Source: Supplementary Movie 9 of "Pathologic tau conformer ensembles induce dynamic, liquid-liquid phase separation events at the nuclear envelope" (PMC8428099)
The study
The authors add brain extracts containing pathogenic tau, from aged transgenic mice expressing human tau with the P301L mutation, to cultured human reporter cells, and study how the cells' own fluorescent tau responds.

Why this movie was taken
It is one of several live recordings of seeded cells. The cells are a HEK293-derived clone (DS1) stably expressing the four-repeat domain of human tau with two disease mutations, fused to YFP (4RD-YFP). They received an S1 brain fraction from TgTauP301L mice with neurological signs; companion movies use extract from non-transgenic mice. Single greyscale panel, laser scanning confocal; brightness reports tau-YFP, and no other structure is labelled. Methods say live imaging began 6 days after seeding. One frame every 10 min for about 7 h; printed clock (read as h:min) runs 00:00 to 07:10. Scale bar 10 µm. The focal plane shown is not stated.

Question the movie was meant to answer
How does the tau-YFP signal behave over several hours in seeded cells, within each cell and in relation to its neighbours?

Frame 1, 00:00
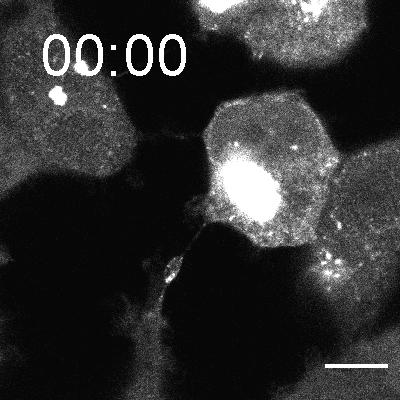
These HEK-derived cells make only the four-repeat core of tau, the part that binds microtubules and also builds the spine of tau filaments, here carrying two mutations that favour aggregation. Unseeded reporter cells of this type keep the protein soluble and spread through the cell (PMC7721367). Misfolded tau from the mouse brain extract can enter and act as a template, recruiting tau-YFP into inclusions, so local brightness reports how densely the protein is packed.

Six days after seeding, conversion is well established but differs between cells. The central cell holds one huge, compact inclusion, roughly 12 by 7 µm and saturated on the detector, beside a darker rounded region that is probably the nucleus. Dimmer tau-YFP still fills the rest of that cell, so a soluble or finely dispersed pool remains to feed growth. A cluster of small puncta lies at the edge of the neighbour touching it, just beyond the central cell's corner. The cell across the gap has two compact foci, and two cells above carry large bright deposits.

Thin tau-YFP-containing processes run from the central cell toward two neighbours, one with a swelling that holds bright spots. These could be nanotube-like bridges, retraction fibres or remnants of division; a single frame cannot show whether tau travels along them. The recording can test whether inclusions grow, break up, or move between cells.

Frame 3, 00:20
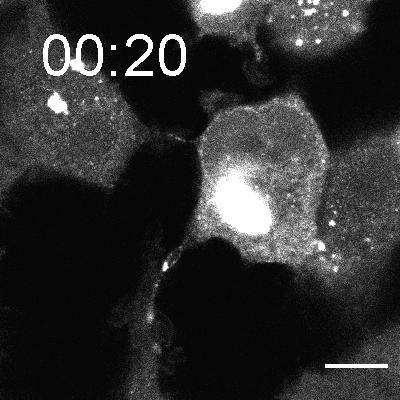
The central cell is crawling and reshaping while its large tau-YFP inclusion stays in one piece. Its lower margin spreads toward the beaded process, closing much of the gap to the swelling, and the inclusion shifts roughly 3 µm the same way, as if carried with the cytoplasm. Faint sheets and rounded protrusions come and go at its edge, probably actin-driven ruffles or blebs. Detector saturation would hide any modest growth of the inclusion.

Smaller aggregates rearrange faster. One punctum of the cluster beside the touching neighbour lay just beyond the central cell's corner at 00:00; it is now larger and sits on the shared border, as the central cell's margin spreads against or beneath it. Which cell owns it cannot be told in one optical section. Of the two cells above, the right-hand one kept a central deposit until 00:10, then showed scattered puncta, through either dispersal or a change in the optical section.

Both thin connections persist. The swelling keeps its bright spot, and small spots lie farther along, but their movement does not establish transfer.

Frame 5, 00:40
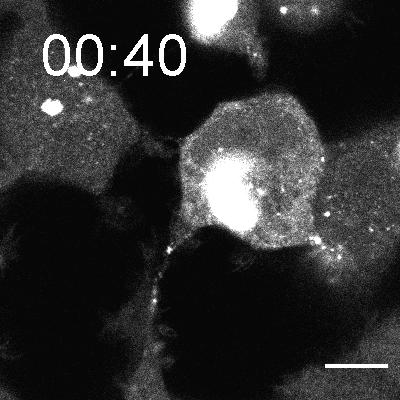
The central cell's inclusion is changing outline without visibly breaking up. The oval mass of tau-YFP has become a longer, curved body, concave toward a dimmer area of cytoplasm. Bending of a deformable assembly could do this, but so could a folded, solid body turning in the optical section. A small punctum beside the concavity was already there at 00:30, so the frames do not establish that it budded off.

The cell's lower margin has pulled back about 2–3 µm, while its side facing the neighbour across the gap has advanced. The beaded process seems mechanically coupled to this: its swelling has narrowed, and its bright spot and a bead farther along both shifted toward the central cell by a similar 2–3 µm. Shared displacement favours pulling on the whole process over cargo transport.

The border punctum, elongated and perhaps double, follows the central cell's corner, while smaller puncta stay on the neighbour's side. It may be stuck to the central cell or lie inside it; no crossing is resolved. Above, the left cell moves farther into view, exposing more of its deposit, which need not mean growth.

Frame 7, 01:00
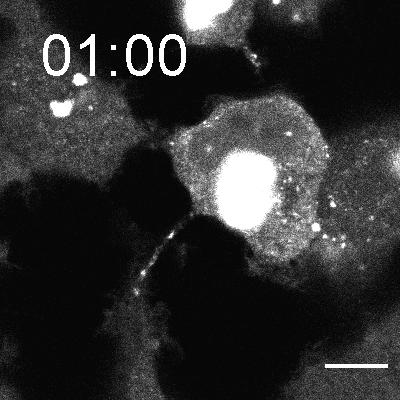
The central cell's tau-YFP inclusion is again a broad, compact oval, so its curved form was transient. It was still notched at 00:50, and by 01:00 the notch had filled and its section had widened by roughly 40%. Rotation or a changed optical section explains this more easily than rapid recruitment, since the diffuse tau-YFP around it keeps its brightness, and it gives no support to a soft, deformable assembly.

Two small puncta persist from 00:50 in the dim, probably nuclear region; they could be inside the nucleus or just above or below it. Others dot the cytoplasm beside the inclusion.

The cell extends toward the neighbour across the gap and pushes its lower margin out, where a bleb at 00:50 gives way to a faint sheet. As its broad corner withdraws, the beaded process straightens and its beads swing with it at roughly similar spacing, supporting tension over transport.

The border aggregate has become one rounder punctum, through merging or reorientation. It moves with the central cell's margin and away from the neighbour's puncta, from about 4.5 to 5 µm since 00:40, so it is probably attached to or inside the central cell; no crossing is demonstrated.

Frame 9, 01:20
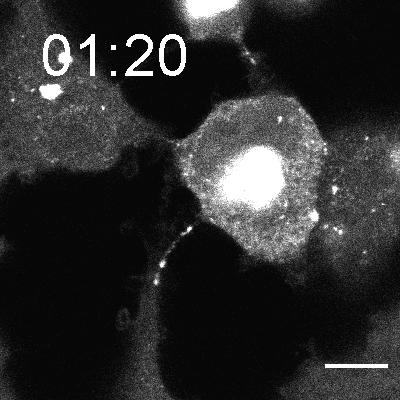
The central cell still keeps its tau-YFP inclusion as one body, now shifted about 2 µm toward the probable nucleus. It turned obliquely by 01:10, then one flank blurred and its saturated area shrank. No fragments separated and the cytoplasm did not obviously brighten, so rotation or tilt out of focus is likelier than disassembly.

The border punctum now sits on the central cell's margin, with a dark strip between it and the neighbour's puncta. It may always have belonged to the central cell or adhered to its surface; since all these puncta shifted together by roughly 2 µm, this is weak evidence for transfer.

The beads again move as a set with nearly constant spacing, while the lower cell's broad extension narrows into a taper beneath them. Their lead bead comes within about 3 µm of the central cell, but none enters. The cell across the gap draws a fine tip to the central cell's corner, while its two foci move 3–4 µm away from that contact.

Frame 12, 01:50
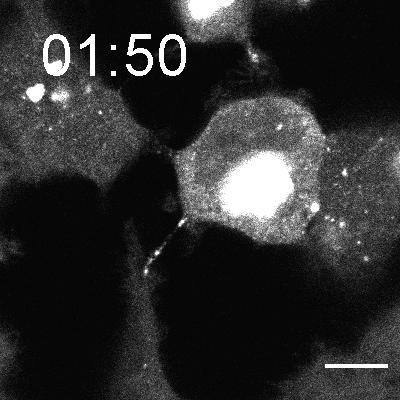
The central cell now meets the beaded process, but contact comes mainly from the cell's own movement. Its lower margin withdraws about 3 µm while the corner facing the process spreads outward, reaching the lead bead by 01:40. The process has since pulled straight, and its outer beads end at almost the same separation as before, about 10 µm, despite a brief shortening at 01:30. This fits a tethered strand under tension. The lead bead sits at the corner and no tau-YFP visibly passes inside, although continuity between the two cytoplasms cannot be judged.

The lower cell, whose process carries the outermost bead, now sends a fine tip about 8 µm past that anchor toward the cell across the gap. It does not yet reach it.

The inclusion's saturated area broadens again without fragments joining it, supporting refocusing or rotation over disassembly at 01:20. The border punctum stays on the central cell's margin, so it more likely belongs there than to the neighbour.

The cell across the gap draws back, leaving only a faint strand. A hazy deposit appears beside its large focus from 01:40, either entering focus or newly separated; it is too diffuse to call fission.

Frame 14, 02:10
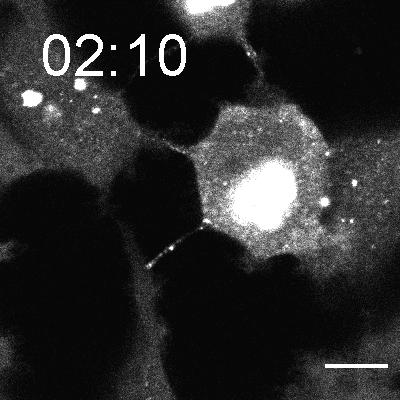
The central cell is retracting from its free side and pulling on both bridges while its contacts hold. Its corner on the beaded process withdraws about 3 µm, but the outer attachment barely moves, and after a brief slackening at 02:00 the strand ends near 11 µm. The lead bead follows the corner, and the added length lies mainly beyond the middle bead, so this looks like elastic stretching or unreeling of membrane rather than tau delivery. The link to the cell across the gap also becomes longer and tauter. The upper margin sinks between two anchored corners, probably under cortical actomyosin tension.

A third connection is forming. The lower cell's thin process continues to grow past the strand's anchor and almost meets a short extension from the cell across the gap, so the beaded strand now branches from the side of this process.

The tau-YFP inclusion travels with the cell body, intact. The brightest nuclear-region punctum vanishes by 02:10, probably out of focus, while a fainter one is visible nearer the inclusion.

Across the gap, one compact focus moves roughly 5 µm toward the central cell while the larger focus shifts only about 1 µm. Such unequal motion suggests internal transport or flow, but the focus remains inside its own cell.

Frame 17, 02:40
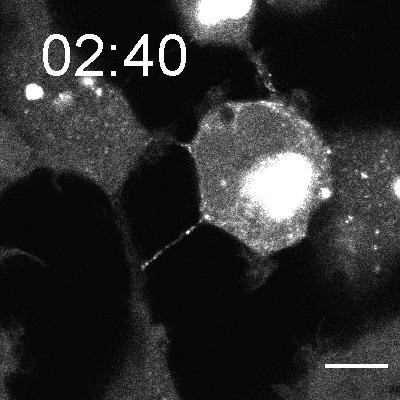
The central cell is rounding up. Its sunken upper margin bulges into a dome by 02:20, its outline is nearly circular by 02:40, and a dark gap opens against part of the touching neighbour. Cortical contraction with loss of adhesion probably drives this; early mitosis is possible, but the smooth, probably nuclear region remains distinct and chromosomes are unlabelled. The tau-YFP inclusion shifts about 3 µm toward that neighbour, intact, and the border punctum stays with the central cell as the gap opens, strengthening its assignment there.

A curled ruffle at the upper margin at 02:20–02:30 is followed at 02:40 by a round, tau-YFP-free vacuole about 2 µm wide just inside. It is probably a macropinosome; tau aggregates are reported to enter cells by macropinocytosis (PMC11710292), although closure of the ruffle is not seen.

The lower cell's process joins the cell across the gap by 02:20, and the beaded strand now runs to its side as a Y-shaped junction. The strand shortens, then lengthens to about 11.5 µm. If its bead is the same one, it moves steadily from about 6 to 2.5 µm from the central cell while its distance from the junction doubles, from about 5 to 9 µm. Uniform stretching cannot explain that; membrane sliding or slow transport could, but the bead has not entered the cell.

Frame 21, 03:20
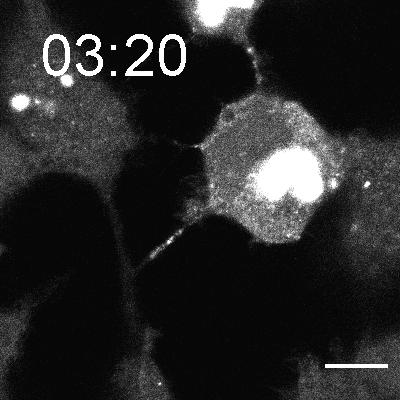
The central cell is losing its round shape and becoming angular under pull from its neighbours. Its margin draws into points at the attached strands, including a beaded one from the cell above that thins from a broader process and meets a peak by 03:10. The probable nucleus and the small vacuole at its upper margin stay visible, so early mitosis now looks unlikely.

The tau-YFP inclusion acquires a notch on the side away from the probable nucleus, shallow at 03:00 and deeper by 03:20. The lobes remain joined. This could be remodelling or the start of splitting, but a folded mass turning in the optical section would look the same, and an earlier notch filled within 10 min.

On the beaded strand, separate beads give way to a thicker, brighter stretch about 6–8 µm long, while the part next to the Y-shaped junction loses its bright bead and becomes thin and dim by 03:10. Tau-YFP or membrane is therefore shifting away from the junction, toward the central cell. A ruffle spreads over the strand's base and the lead bead is no longer distinct, but entry is not shown. The bridge between the lower cell and the cell across the gap persists.

The touching neighbour loses most visible puncta and the border punctum dims, probably through defocus.

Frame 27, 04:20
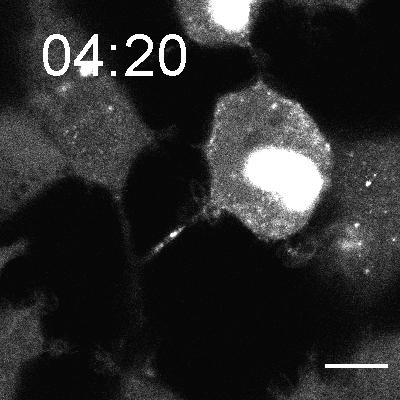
The central cell's tau-YFP inclusion is turning rather than dividing. Its notch lasted through 04:10 while one lobe rose and the other dropped, and by 04:20 the mass is an oblique bean with only a shallow concavity. The lobes never separate, so a folded body rotating through the optical section fits better than fission.

The border punctum returns by 03:40, touches the inclusion's edge at 04:00, then disappears. The inclusion may have absorbed it, but saturation or defocus could equally hide it. Puncta also return in the touching neighbour, including a hazy cluster by 04:10, which supports my defocus reading. In the cell across the gap, the larger focus blurs away within 10 min, too fast to favour disassembly.

The beaded strand stays near 12 µm, with a distinct bead again but no visible entry. The upper strand loses its bright beads by 04:00, through defocus or movement. Faint lobes at the lower margin, probably ruffles or blebs, show the cell edge remains active.

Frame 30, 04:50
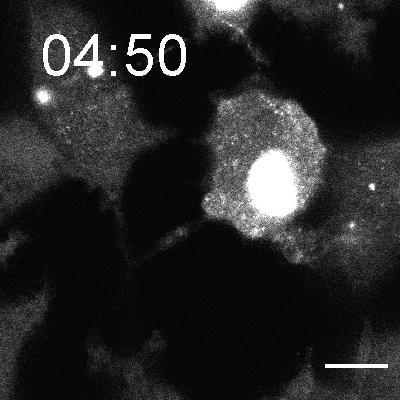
The central cell's tau-YFP inclusion keeps turning as a unit. Its long axis swings from oblique to nearly upright, mostly after 04:30, and its margin nearest the touching neighbour retreats about 4 µm. The remaining concavity disappears without fragments, further weakening the fission reading. Its smaller outline probably reflects reorientation or focus, since the cytoplasm does not clearly brighten.

The beaded strand's base fills into a taper by 04:40, then becomes a rounded bulge, probably a bleb or recoil after tension eased. The bright bead smears out and the strand fades, but defocus explains this as well as delivery does; no bead is followed into the cell. At the lower margin, a ruffle becomes a fuller tau-YFP-containing protrusion.

The cell above retracts, leaving a longer, beaded strand, while the central cell's peak flattens. Across the gap, a large compact focus is sharp again by 04:50, consistent with the earlier loss being defocus.

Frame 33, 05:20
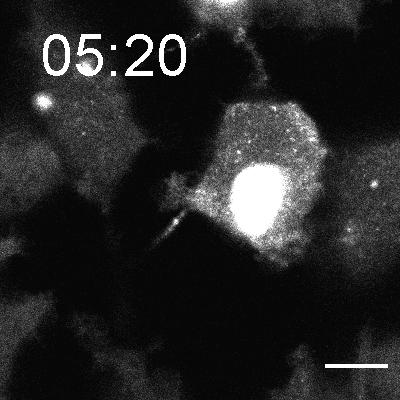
The central cell is shifting its contents toward the beaded strand while its upper margin retreats about 2 µm. The tau-YFP inclusion moves roughly 3–4 µm in that direction and stays whole, with cytoplasmic flow or cortical contraction probably carrying it. Its slightly larger saturated area again fits tilt or focus better than growth.

The bulge at the strand's base is gone by 05:00, as expected of a bleb, and a faint, lobed sheet extends there from 05:10, probably an actin-driven ruffle. Another sheet, at the lower margin, reaches out at 05:00 and largely withdraws within 10 min.

The strand's bead is compact again at 05:00, so its earlier smearing was probably defocus, not delivery. Its distance from the cell then falls from about 5–6 to 2–3 µm, mainly because the cell corner advances; it remains outside. The strand's far end fades, so its attachment is uncertain.

The upper strand now stops about 3 µm short of the central cell, through detachment or defocus, and the cell across the gap withdraws its tip.

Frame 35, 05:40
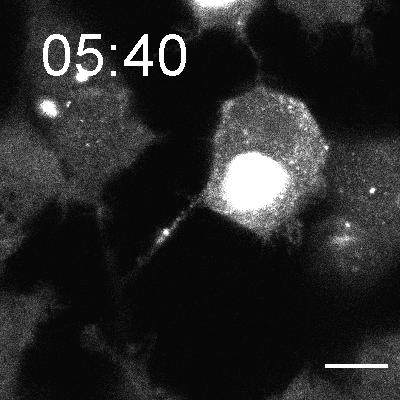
The central cell is pulling back from the beaded strand, and the strand's bead moves the opposite way. The bead shifts nearly 3 µm outward, in about equal steps over the two intervals, while the cell corner withdraws about 3 µm, mostly after 05:30, widening their separation to about 8 µm. If it is the same bead, recoil toward the outer anchor, membrane sliding or outward transport could explain this; nothing is delivered to the central cell during this interval. The outer strand becomes visible again down to its junction with the bridge between the lower cell and the cell across the gap, so its earlier fading was probably defocus and the anchor still holds.

The cell's ruffle at that corner disappears, and its lower margin retreats, leaving thin threads and loops, probably retraction fibres or remnants of the sheet. Its upper margin rises nearly 3 µm into a peak that meets the upper strand, either by reattachment or because contact had been out of focus; the pointed shape suggests tension.

The tau-YFP inclusion moves nearly 3 µm toward the probable nucleus, becoming broader but shorter. Its similar area fits rotation, without evidence of growth or fragmentation.

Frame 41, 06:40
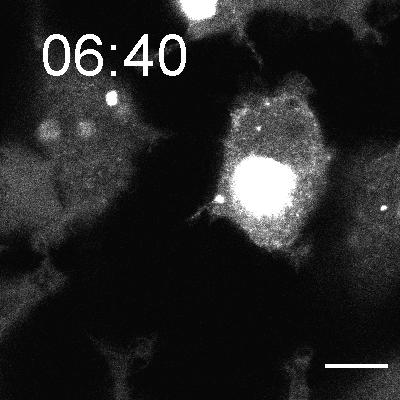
The beaded strand has lost its outer anchor, and the central cell is reeling it in. At 06:00 the strand still meets the bridge between the lower cell and the cell across the gap, with its bead already moving inward. By 06:10 its outer end is free and that bridge has almost vanished, so the three-way connection gave way within one interval, probably under tension. The free end then recoils, about 12 µm in all by 06:40. With the cell corner shifting only a few micrometres, the bead travels about 10 µm, reaches a small cytoplasmic taper at 06:30 and lies within the cell's outline at 06:40, about 2 µm from the large inclusion. The strand beyond it shortens from about 10 to 6 µm, which fits an elastic, retracting process better than cargo moving along a fixed bridge.

Tau-YFP has thus reached the central cell along the strand. But a strand that recoils into this cell may have been its own process, so the bead could be its own tau coming back; one optical section also cannot tell inside from just above or below.

The large inclusion stays whole. Across the gap, an additional focus sharpens, then blurs along with the older large one, probably through focal changes. The upper strand again ends short of the central cell, whose top margin extends a faint ruffle or bleb.

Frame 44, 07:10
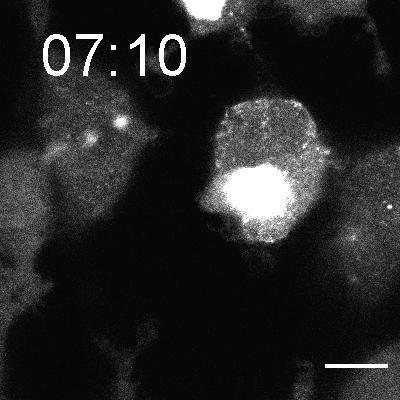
The central cell has finished retracting the beaded strand: by 06:50 both strand and bead are gone, and a ruffle at that corner becomes a blunt, tau-YFP-filled protrusion by 07:10. The bead, last seen within the cell's outline close to the inclusion, may have joined it, passed behind its saturated image or left focus; incorporation is plausible but unproven.

The inclusion shifts nearly 2 µm toward that corner by 06:50, then partly back, ending broader and flatter. Fusion with the bead cannot be excluded, but the inclusion has often changed outline this way by turning. The upper margin smooths into a dome as its ruffle withdraws, probably under cortical tension, and small spots line the edge facing the touching neighbour without visibly crossing.

Across the gap, the brightest focus moves about 4 µm and the hazier ones roughly 2–3.5 µm in broadly the same direction, suggesting shared cytoplasmic movement.

Over seven hours, the large inclusion persists without demonstrated fission or clear growth and the diffuse tau-YFP keeps its brightness, while the cell's section shrinks by about 30% as it rounds. Small aggregates and processes rearrange; transfer between cells is never directly resolved.

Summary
These cells make a soluble, aggregation-prone tau-YFP fragment. In this system, misfolded tau from the brain extract is known to template its conversion into inclusions, but that step preceded the movie. The central cell already holds a compact inclusion about 12 by 7 µm at 00:00, alongside diffuse tau-YFP whose brightness stays nearly constant. Over seven hours the inclusion shifts with the cytoplasm, notches transiently (00:40, 03:20), swings upright (04:50) and ends broad and flat (07:10), probably by rotating through the optical section: its sectional area rises and falls without a trend. Detector saturation hides modest growth or loss.

The cell meanwhile ruffles, rounds up by 02:40, then becomes angular under pull from attached strands; its section shrinks by about 30% overall. A beaded strand carrying tau-YFP meets its corner by 01:40. From 02:20 the strand's far end sits on a new thin bridge between the lower cell and the cell across the gap, forming a Y. That junction holds until 06:00; by 06:10 the strand is free and the bridge nearly gone, and the strand recoils into the central cell by 06:50. Small puncta appear, vanish and return in several cells, often through defocus.

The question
The movie answers partly. Within cells, the large tau-YFP inclusion is stable: it persists in every frame, moving and changing outline without demonstrated fission or growth (compare 00:00, 02:40, 05:20 and 07:10). Small foci are more mobile, although focal changes limit tracking.

Between cells, tau-YFP-containing strands form tense, temporary links (01:20, 02:40). Two events could be transfer. The strand's bead reaches the central cell's taper at 06:30, lies within its outline at 06:40 and is missing at 06:50. Earlier, a punctum just outside the central cell's corner at 00:00 sits on the shared border from 00:20, lies inside the central cell's rim by 02:10, touches the inclusion at 04:00 and is not seen afterwards. Neither establishes transfer: the strand may be the central cell's own process, the punctum may have been in an overlapping edge of that cell all along, and defocus or saturation could hide both endings. No new inclusion is seen to be seeded in a neighbour. In the companion movie of cells given non-transgenic extract, tau-YFP stays diffuse without bright inclusions or beaded strands, although the edges still ruffle; so aggregates go with the pathogenic extract, but ruffling does not.

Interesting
1. A recoiling strand brings tau to the cell. The bead moves in as the strand loses its far anchor. A companion movie of seeded cells shows a different mode: a swelling with a bright inclusion travels roughly 18 µm into a cell in about 1 h 40 min along a strand that remains. Contact-dependent transfer of tau aggregates, and aggregates within nanotubes, are reported elsewhere (PMC7721367). Confidence is high for recoil, low for transfer here. Test with differently tagged tau in donor and recipient cells, a membrane dye and fast z-stacks.

2. A border punctum may join the large inclusion. It stays with the central cell as the cells separate, then touches the inclusion and disappears. Its attachment to the central cell is fairly certain by 02:10; an origin in the neighbour and fusion are guesses. Test with photoconverted tau in one cell and unsaturated, three-dimensional imaging.

3. Diffuse tau-YFP persists beside the inclusion, while the cell surface stays active. Much of the dim pool may resist recruitment or be replaced by synthesis. A ruffle followed by a tau-free vacuole (02:20–02:40) is probably macropinocytosis, a reported entry route for tau aggregates (PMC11710292), and edge puncta could be endosomes. Persistence is clear, but the mechanism and punctum identity are not. Test with FRAP, synthesis inhibition, a fluid-phase dye and endosome markers.

